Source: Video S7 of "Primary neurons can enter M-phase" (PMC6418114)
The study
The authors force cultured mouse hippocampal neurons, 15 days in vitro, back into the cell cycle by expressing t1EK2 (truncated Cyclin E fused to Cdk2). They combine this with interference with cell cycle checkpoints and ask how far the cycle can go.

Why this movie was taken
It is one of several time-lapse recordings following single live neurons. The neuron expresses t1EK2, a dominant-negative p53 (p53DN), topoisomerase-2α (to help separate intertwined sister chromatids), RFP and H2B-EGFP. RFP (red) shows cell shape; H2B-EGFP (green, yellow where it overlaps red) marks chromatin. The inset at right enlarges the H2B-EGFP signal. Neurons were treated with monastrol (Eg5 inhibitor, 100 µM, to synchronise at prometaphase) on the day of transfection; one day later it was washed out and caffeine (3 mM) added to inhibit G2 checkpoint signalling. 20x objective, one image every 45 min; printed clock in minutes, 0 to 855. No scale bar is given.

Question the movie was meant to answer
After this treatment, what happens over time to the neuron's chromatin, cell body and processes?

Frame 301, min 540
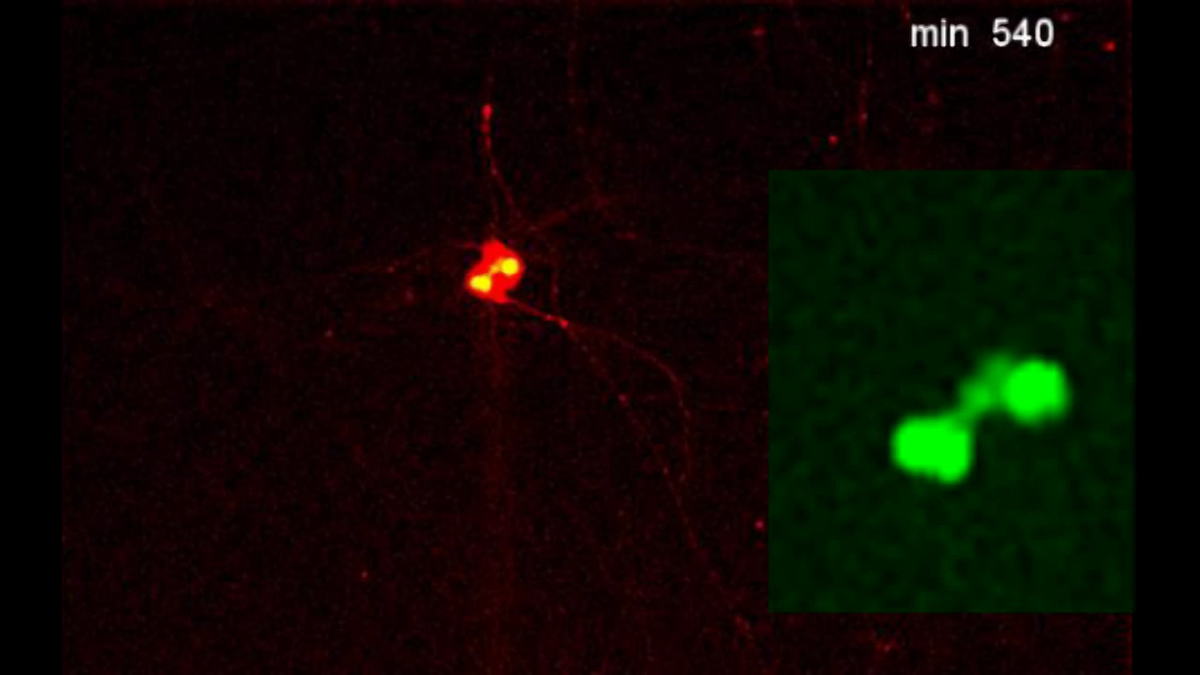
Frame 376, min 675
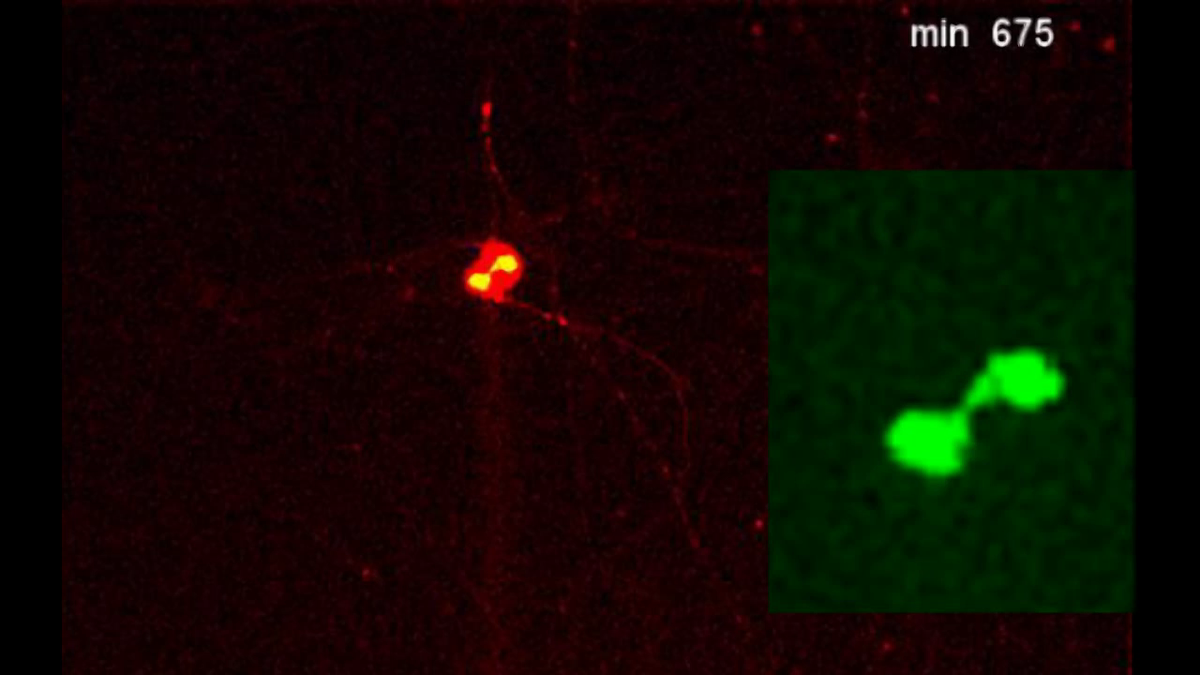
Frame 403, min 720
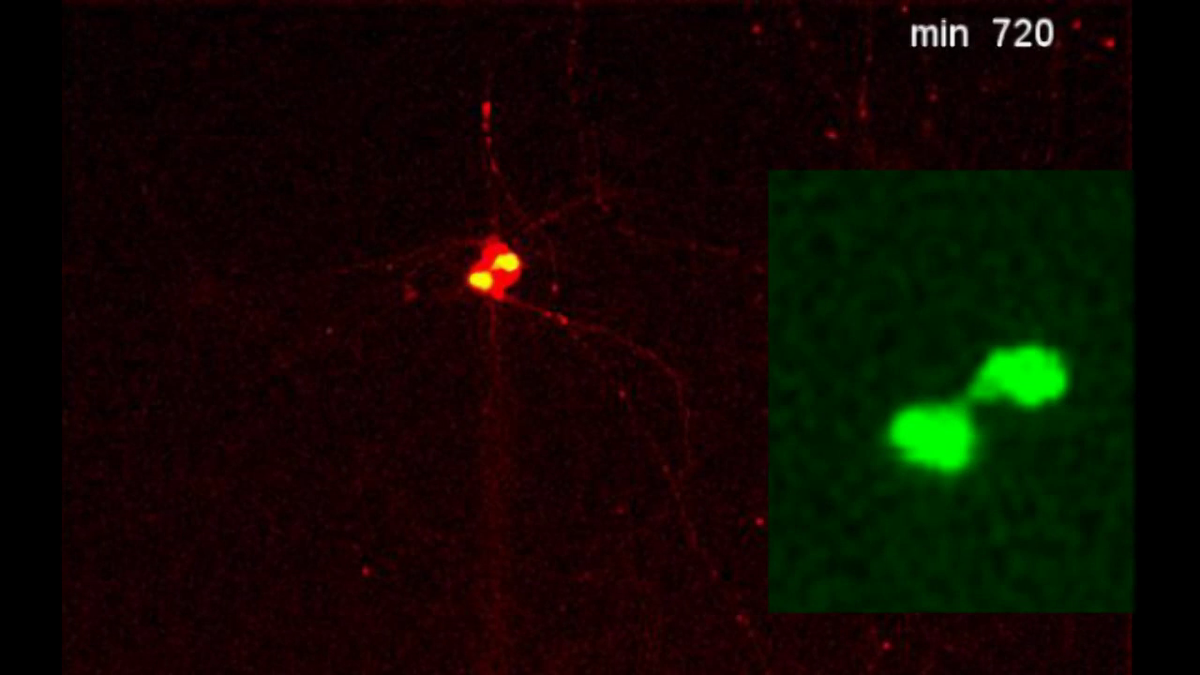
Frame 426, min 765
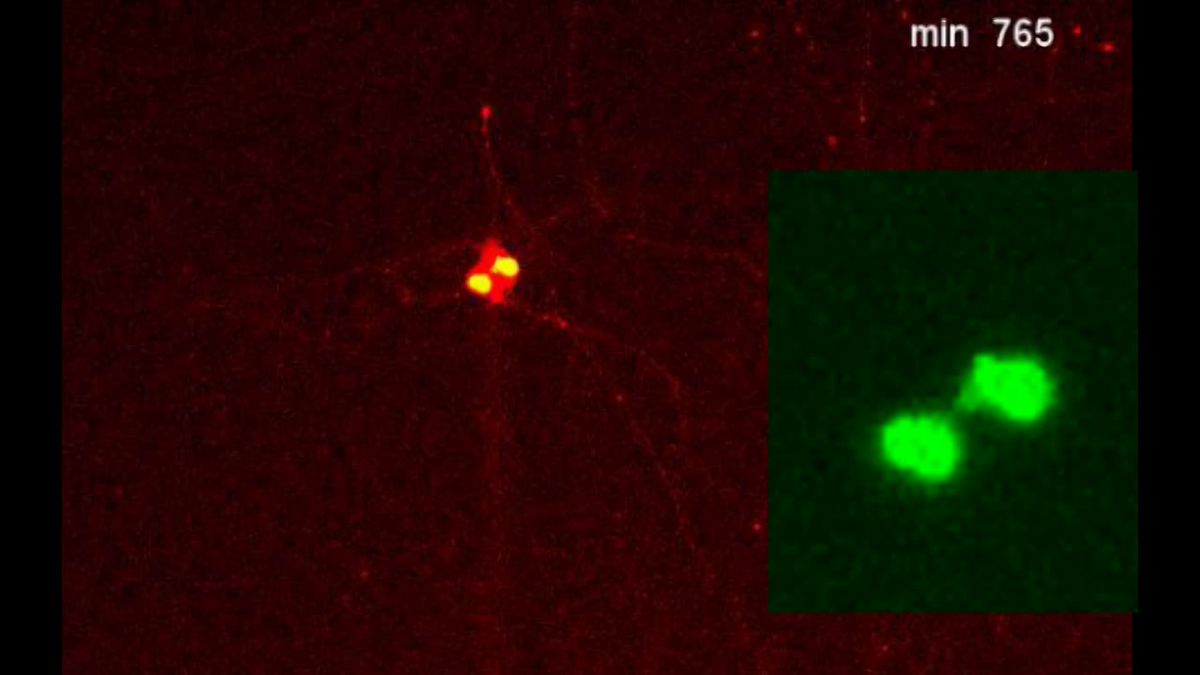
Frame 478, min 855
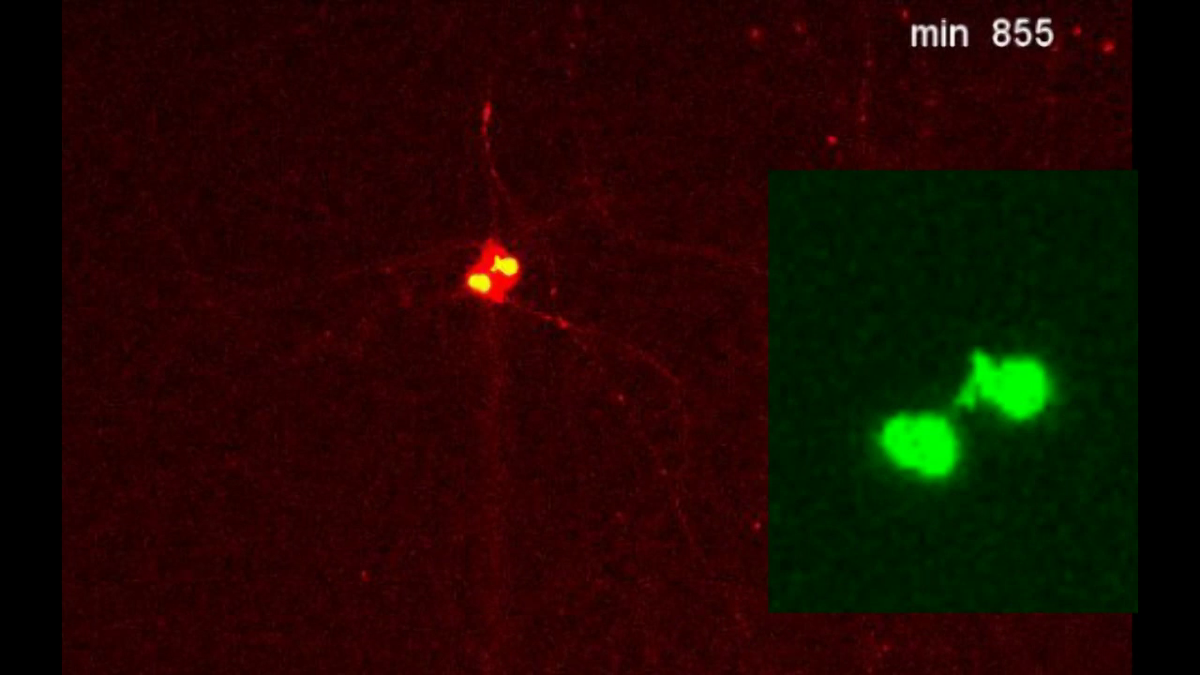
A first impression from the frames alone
The bridge fails at one end and its material ends up on one mass while the spacing stays fixed. Frames: the strand narrows by min 675, is dimmest next to the mass near the long process at min 720, and by min 765 to 855 is a stub on the other mass. The distance between masses hardly changes. Inference: loss of the link did not need further spindle elongation, so local decatenation by the added topoisomerase-2α, nuclease cutting, late cohesin loss, or release of a kinetochore attachment at that end could explain it. Recoil to one side suggests the strand was under tension and failed at its anchorage, not at its middle. A thread too thin to resolve may remain.

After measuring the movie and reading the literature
Chromatin bridge fades slowly at one fixed spot
In one neuron forced into division, the DNA link between two chromatin masses faded over about six hours at one fixed off-centre place while the masses stayed about equally far apart, leaving more of its material on one side, but no large snap-back is seen and the movie cannot show whether the link was really cut.

This rests on 1 bridge in 1 neuron; 0 of 4 other movies compared repeat it. Two things cannot be settled: whether the DNA link is lost, and what removes it.

The neuron pulls its chromatin into two masses joined by a bridge inside one cell body. The first reader saw the bridge fail beside the lower-left mass, its material ending on the other, with fixed spacing, and inferred release under tension.

The spacing claim holds. From min 405 the masses stay 31-33 px apart in 11 of 11 images at a constant in-plane angle, and the inset agrees. The link does not fade because the masses move apart.

The asymmetry holds too, but it is old. The dimmest point lies 0.38-0.42 of the way from the lower-left mass in 11 of 11 images, and the upper-right part was heavier from min 405. Neck brightness falls from 198 at min 405 to 94 at 675, 47 at 720 and about 30 after 765, with two small reversals. This is slow fading at a fixed place rather than a late failure.

Large recoil is not supported. Fading a strand digitally, without motion, shifts both tips inwards about as far as observed and leaves the thin point in place. Withdrawing 60% or more of the stub would move the tip to 10-12 px from the mass centre and the thin point towards the middle; neither is seen. A 30% withdrawal gives the observed tip position, so a small recoil remains possible.

Separation is open. At the end the neck is no brighter than overlapping blur could give, yet it never reaches background, and the test misses some visible necks. Display settings change at min 765, just when the stub looks free, though most dimming came earlier. Integrated bridge signal rises again at 855, but that measure is unreliable.

Elsewhere, S8's masses keep separating and S9 shows no comparable bridge; in S6 a small body leaves and rejoins a large mass; S5, without added TOP2α, fragments and is no control.

The paper cites S7 only as anaphase/cytokinesis failure; Figs 5, 6 and S2 do not follow this bridge. In other animal cells bridges are known to persist, seldom break in anaphase, and can go to one nucleus (PMC4718638), so one-sided uptake needs no break.

My reading is an ordinary persistent bridge, slowly thinned and probably absorbed mostly by the mass that held more of it (0.6). What is left as new is small: the fixed thin point and spacing, measured in one neuron.

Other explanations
1. Sudden cut or release at the lower-left end with recoil. For: one-sided stub after min 765; a small (30%) withdrawal gives the observed tip position. Against: weak point in place from min 405, most dimming earlier, both tips recede, no shift of the neck. About 0.15.
2. Link persists as a thread too thin or dim for 20x. For: neck signal never reaches background, and the halo test cannot exclude it. It can coexist with the best explanation: about 0.5 that some DNA link remains; about 0.15 as the whole account.
3. Display, focus or contrast change makes the bridge seem to vanish. For: setting change at min 765; edge sharpness also dips at min 630 and 720 (13.3, 15.9), where the neck reads low. Against: the fall from 198 to 94 by min 675, at similar sharpness and settings. About 0.08 as main cause.
4. Whole lagging chromosome drawn to one pole by unequal kinetochore fibres, as proposed in PMC4718638. For: unequal distribution by min 405. No kinetochore marker, so not testable here; it is a mechanism within the best explanation.
5. Cell death. For: stressed cell, thinning processes. Against: two compact masses to min 855, unlike the scattered fragments in S5. About 0.02.

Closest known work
Nearest, opened: PMC4718638. In cultured animal cells most bridges do not break in anaphase and persist into G1; unequal kinetochore-fibre lengths may put a bridged chromosome into one daughter nucleus. Same: a persistent bridge and one-sided inheritance without a need for breakage. Differs: not neurons, kinetochores marked, mostly fixed cells. Left as new: one neuron in which thin-point position and spacing are followed for 7.5 h.
PMC8160109 (opened): review of removal by actomyosin force, TREX1 and LEM-3/ANKLE1; ends retract after LEM-3 processing. Differs: largely dividing cells or midbody.
PMC12528419 (opened): bridged nuclei under tension; broken bridges can occur with an intact canal. Differs: human cells in cytokinesis.
PMC5916918 (opened): bridge after loss of TOP2A accumulation resolves to a micronucleus. Differs: end state.
PMC7276528 (not opened, abstract opening): TOP2α and ultrafine bridges.
PMC3510051 (not opened, abstract opening): fly neurons re-enter mitosis and become binucleate.

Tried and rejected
Large recoil: rejected by tracking and by digital withdrawal and dim-only controls; a small recoil is not rejected. Rotation as the cause of constant spacing: in-plane angle constant, but tilt in depth cannot be tested. Integrated bridge brightness: discarded, it depended on the mass split and saturation, and it rose again at min 855 (163062 against 70500 at 810 in the inset), which goes against a steady loss if taken at face value. Halo test as proof of separation: rejected as underpowered. S5 as a no-TOP2α control: no comparable anaphase.

